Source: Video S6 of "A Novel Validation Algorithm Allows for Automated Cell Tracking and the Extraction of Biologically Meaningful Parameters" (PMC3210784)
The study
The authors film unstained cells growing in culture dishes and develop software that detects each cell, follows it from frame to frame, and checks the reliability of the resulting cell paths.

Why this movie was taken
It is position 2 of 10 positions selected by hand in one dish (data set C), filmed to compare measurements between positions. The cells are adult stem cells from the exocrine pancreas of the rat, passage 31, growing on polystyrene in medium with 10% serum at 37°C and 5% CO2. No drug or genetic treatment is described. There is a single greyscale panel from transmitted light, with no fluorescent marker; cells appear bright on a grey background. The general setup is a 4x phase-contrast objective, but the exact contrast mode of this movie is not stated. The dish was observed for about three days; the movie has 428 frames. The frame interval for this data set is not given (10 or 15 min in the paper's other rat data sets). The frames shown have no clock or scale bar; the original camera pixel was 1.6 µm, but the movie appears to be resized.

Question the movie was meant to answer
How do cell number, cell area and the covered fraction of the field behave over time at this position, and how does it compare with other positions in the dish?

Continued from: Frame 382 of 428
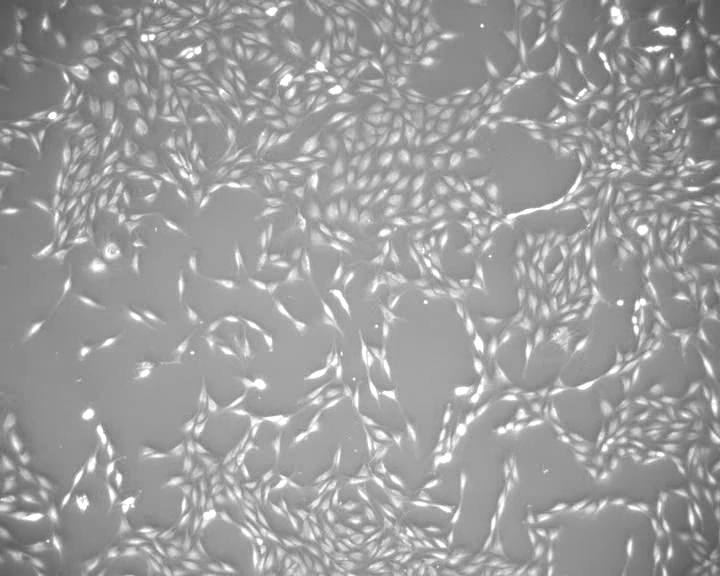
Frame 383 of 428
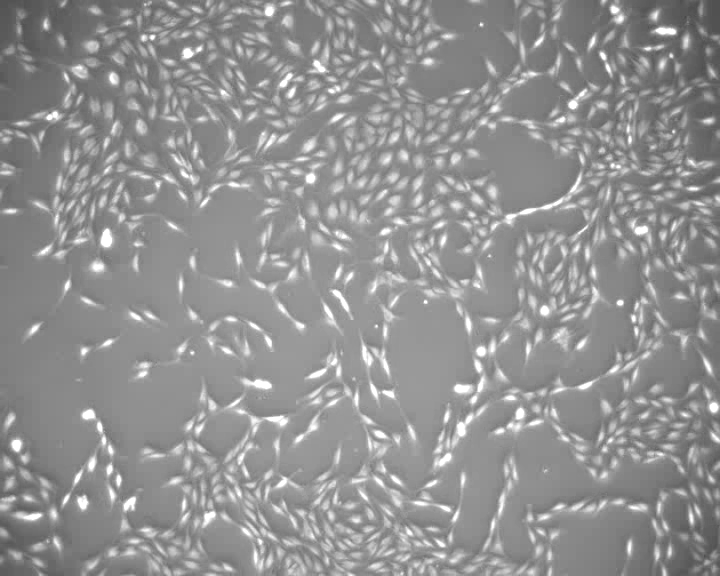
Cells at several points in mitosis change state together within this single interval. A spindle at the lower-left edge retracts its ends into a sphere, and new round cells appear on the central sheet's left margin, in the packed patch right of the sheet, and along the right-hand strands. These cells have probably just entered mitosis, their cortices stiffening as adhesions are released.

Others are further along. The round cell on the left-hand strand is now two small bodies, and the tailed round cell left of the column has lengthened into lobes, suggesting cytokinesis. In the left gap, a bright body has softened into one of two slender neighbours, probably respreading. Mitosis is therefore still widespread, though the sheet's interior shows no clear new rounding.

Below the upper-left network, the granular ring is gone and a compact bright body lies at the upper side of its former footprint. A large flat cell that has just rounded, probably for mitosis, would look like this; a dying remnant pulling together cannot be excluded from one frame.

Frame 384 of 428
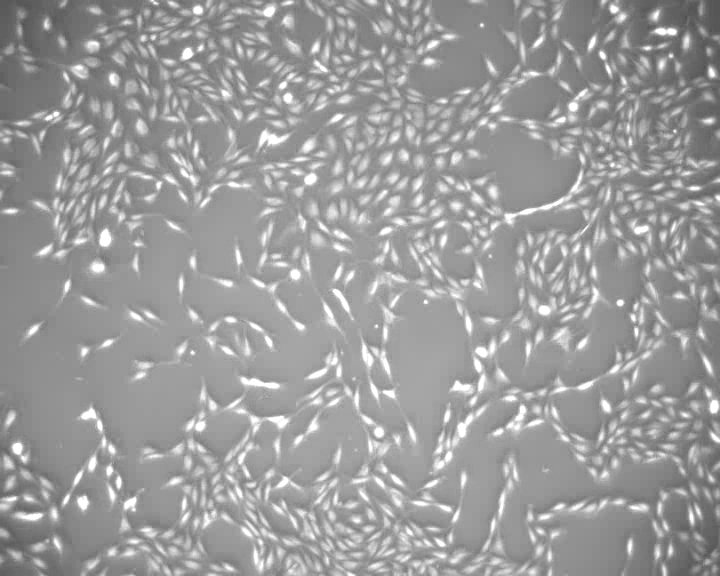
Mitosis turns over visibly within this one interval, with cells entering and leaving division side by side. The lobed cell left of the column is now two slender cells end to end, confirming the suspected cytokinesis, and the daughters at the top of the left-hand strand flatten and grow pointed edges. The bright body left of the right-hand strand also lowers into a triangle, probably as its adhesions rebuild. A round cell farther along that strand has lengthened into lobes, probably in anaphase or cytokinesis.

At the same time, a triangular cell at a network junction in the left gap has become a sphere, still close to its former neighbours, and a spindle near the foot of the column has rounded too. In the upper-left network, another cell rounds while adjacent spindles thicken into a bright cluster, perhaps preparing to divide together. The central sheet's interior stays free of clear rounding. The two compact bodies below the upper-left network hardly change, so their fate remains open.

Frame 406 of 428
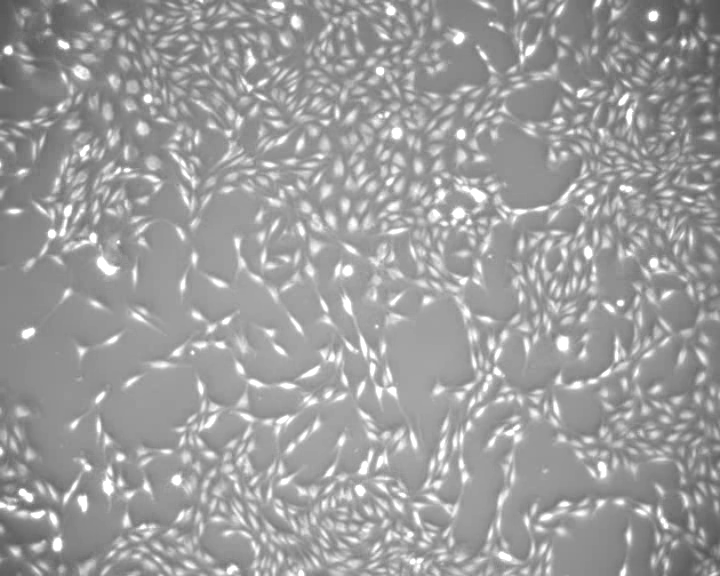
The central sheet has resumed dividing, so its earlier lull was probably a pause between locally synchronous cycles rather than lasting contact arrest. A few cells rounded at first. Then, within about 80 min, a cluster rounded together on the margin facing the enclosed gap, and isolated spheres now sit among polygonal neighbours. Division elsewhere takes the population from roughly 1100 to about 1240 in 22 frames (under 4 h at the assumed 10 min).

Below the right-hand packed patch, a large, fan-shaped flat cell held its spread for about 2 h, then drew itself into a thick, bright body within about an hour. It has not divided; its size makes a polyploid cell entering mitosis possible, but slow detachment is another option.

Crawling cells now push into the enclosed gap, while elongated cells in the left gap link into a loop, partitioning open surface. Below the upper-left network, the upper compact body became two-lobed within about 40 min, parted into two, and both daughters flattened into thin, pale cells, so it was dividing rather than dying. Its neighbour then thickened into a bright crescent, perhaps rounding in turn. The inert right-hand cell and compact lower-left body remain undivided.

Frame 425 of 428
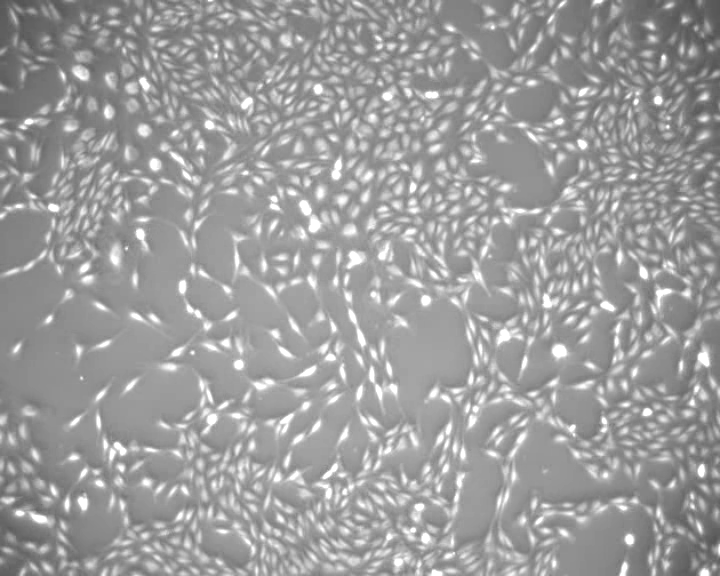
Cycling continues even in crowded regions, raising the population from roughly 1240 to about 1400 cells in 19 frames (about 3 h at the assumed 10 min). Around a small opening in the right-hand packed patch, about eight cells rounded together within 30 min and most respread within the next hour as thin neighbours. This again suggests relatives sharing cycle timing. The central sheet's marginal cluster also flattened, while new spheres and two-lobed cells appeared in its interior and left side, strengthening the case against lasting contact arrest.

The former fan-shaped cell stays rounded throughout, becoming more spherical without a furrow. Its neighbours divide far faster, so mitotic arrest or failing attachment is likelier than ordinary mitosis. Below the upper-left network, the bright crescent became two-lobed, parted into two bodies and began to respread, so this large cell also divided; the pale flat cell beside it has thickened again.

A crawling neighbour reached the inert right-hand body, shifted it from the spot it had held since the start, and then rounded up. The inert body can no longer be told apart, so it may have been engulfed or hidden. Cells narrow the enclosed gap from its right side, and elongated cells bridge open surface at the left edge, though the large left gap persists. The compact lower-left body remains undivided.

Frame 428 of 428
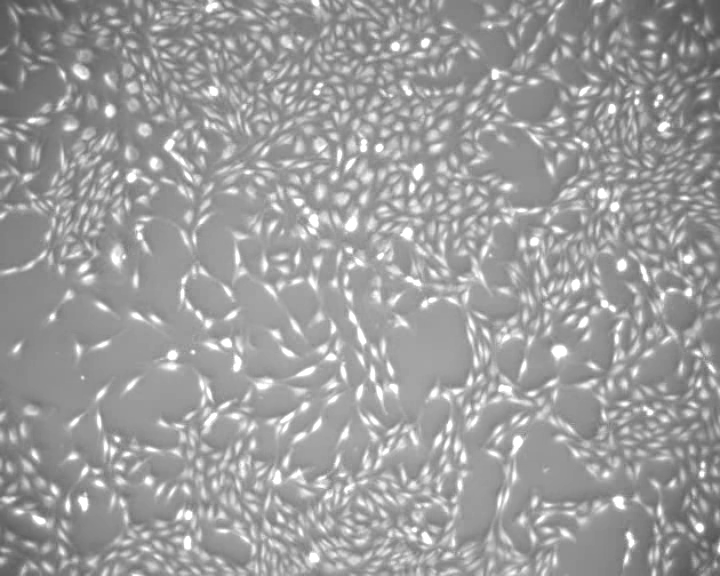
Cells keep dividing in every setting as the movie ends. Within about 30 min at the assumed 10 min per frame, a polygonal cell in the central sheet rounded and became two bodies. A flatter neighbour below it also rounded and is now lengthening, and new spheres appear nearby and in the right-hand network. The isolated round cells at the top edge of the cell-free gap beside the column and in the gap under the lower-right arch elongated into two-part bodies. Crowded and open cells are therefore still cycling, with no sign of lasting contact arrest.

The field now holds about 1400 to 1450 cells. From about 80, that implies a doubling time of about 17 h if net migration is small. Cells cover roughly three quarters or more of the surface, but coverage lags number because daughters pack beside relatives, leaving the left gap open.

The former fan-shaped cell is still rounded without a clear furrow, and the compact lower-left body remains undivided. The rounded cell that had reached the inert body now shows as two bodies, which could be daughters or the cell and the inert body parting. Below the upper-left network, the once pale cell persists as a thick, elongated body, so it is alive rather than a remnant.

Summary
Rat pancreatic stem cells turn a sparse culture into a nearly connected layer by repeating one cycle: a spread cell rounds up, divides, and its daughters respread and crawl short distances. Times assume about 10 min per frame. About 80 mostly single cells at the start became roughly 145 by frame 108 (18 h), while covering little surface. Daughters stayed near relatives, so clusters grew into strands, and by frame 275 (46 h, about 500 cells) these formed meshes and a central polygonal sheet. By frame 382 (64 h, about 1100 cells) the networks had merged across much of the field. At frame 428 (71 h) about 1400 to 1450 cells left only separate gaps, the largest on the left. Visible divisions far exceeded visible losses, though migration across the borders was not measured. The sheet's lull around frames 366 to 384 ended by frame 406, so crowding had not imposed lasting cycle arrest. Long-undivided cells had different fates: a thick upper-left cell finally divided by frame 299, and two large cells in the same place, probably its daughters, divided between frames 383 and 414. The inert right-hand cell lost about half its area by frame 108, favouring death, and after frame 406 a crawling neighbour displaced it and it was lost from view.

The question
Cell number rises about 18-fold, or 4.2 doublings at a mean of about 17 h each if net migration is small. Growth was not uniform: doubling took roughly 23 h up to frame 106, about 15 h between frames 199 and 382, and nearer 20 h from frame 366, although crowded cells may be undercounted. Covered fraction rises from about 8% (frame 1) to 13% (frame 108), 37% (frame 275), two thirds (frame 382) and nearly four fifths (frame 428), with about 7 points of uncertainty either way late on. Covered area per cell falls by roughly 45%; some of this reflects the margin around isolated cells, but packed late cells are also visibly smaller. Rounding shrinks a cell briefly and respreading restores it. Two other positions in the dish, counted in the same way, behave alike: position 1 goes from about 94 to 1800 cells and position 3 from about 80 to 1600, with coverage rising from 8% to about 85% and 83%. Position 2 therefore grows at nearly the same rate and ends somewhat less crowded.

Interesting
1. Neighbours sometimes round up together, as around frames 321 and 410. Over frames 240 to 428 near-simultaneous roundings of close neighbours were only about a fifth more frequent than random pairing of cells would give, so the clustering is real in single bursts but modest overall. Relatives may inherit cycle timing, which in other cell types correlates even between second cousins [PMC7018508], or share a local cue. Lineage tracking with a cycle reporter such as FUCCI could compare sisters with unrelated neighbours at equal distance.

2. A polygonal sheet grows beside spindle networks, and gaps acquire smooth, curved borders, notably the arc at frame 382. This could reflect clonal differences in adhesion, or density and tension along the edges. The shapes are clear, the mechanism is a guess. Cadherin staining, replating of isolated clones, and laser cutting of an arc (recoil would show tension) could separate these.

3. The large fan-shaped cell rounded up by about frame 402 and remained round without a clear furrow through frame 428, over 4 h, while well-followed neighbours went from rounding to two lobes in about 40 min. Its rounded outline covers about three times the area of a typical rounded cell. A polyploid cell arrested in mitosis is possible, as is detachment; confidence is low. A live DNA label and longer filming would show ploidy, condensed chromosomes and fate.

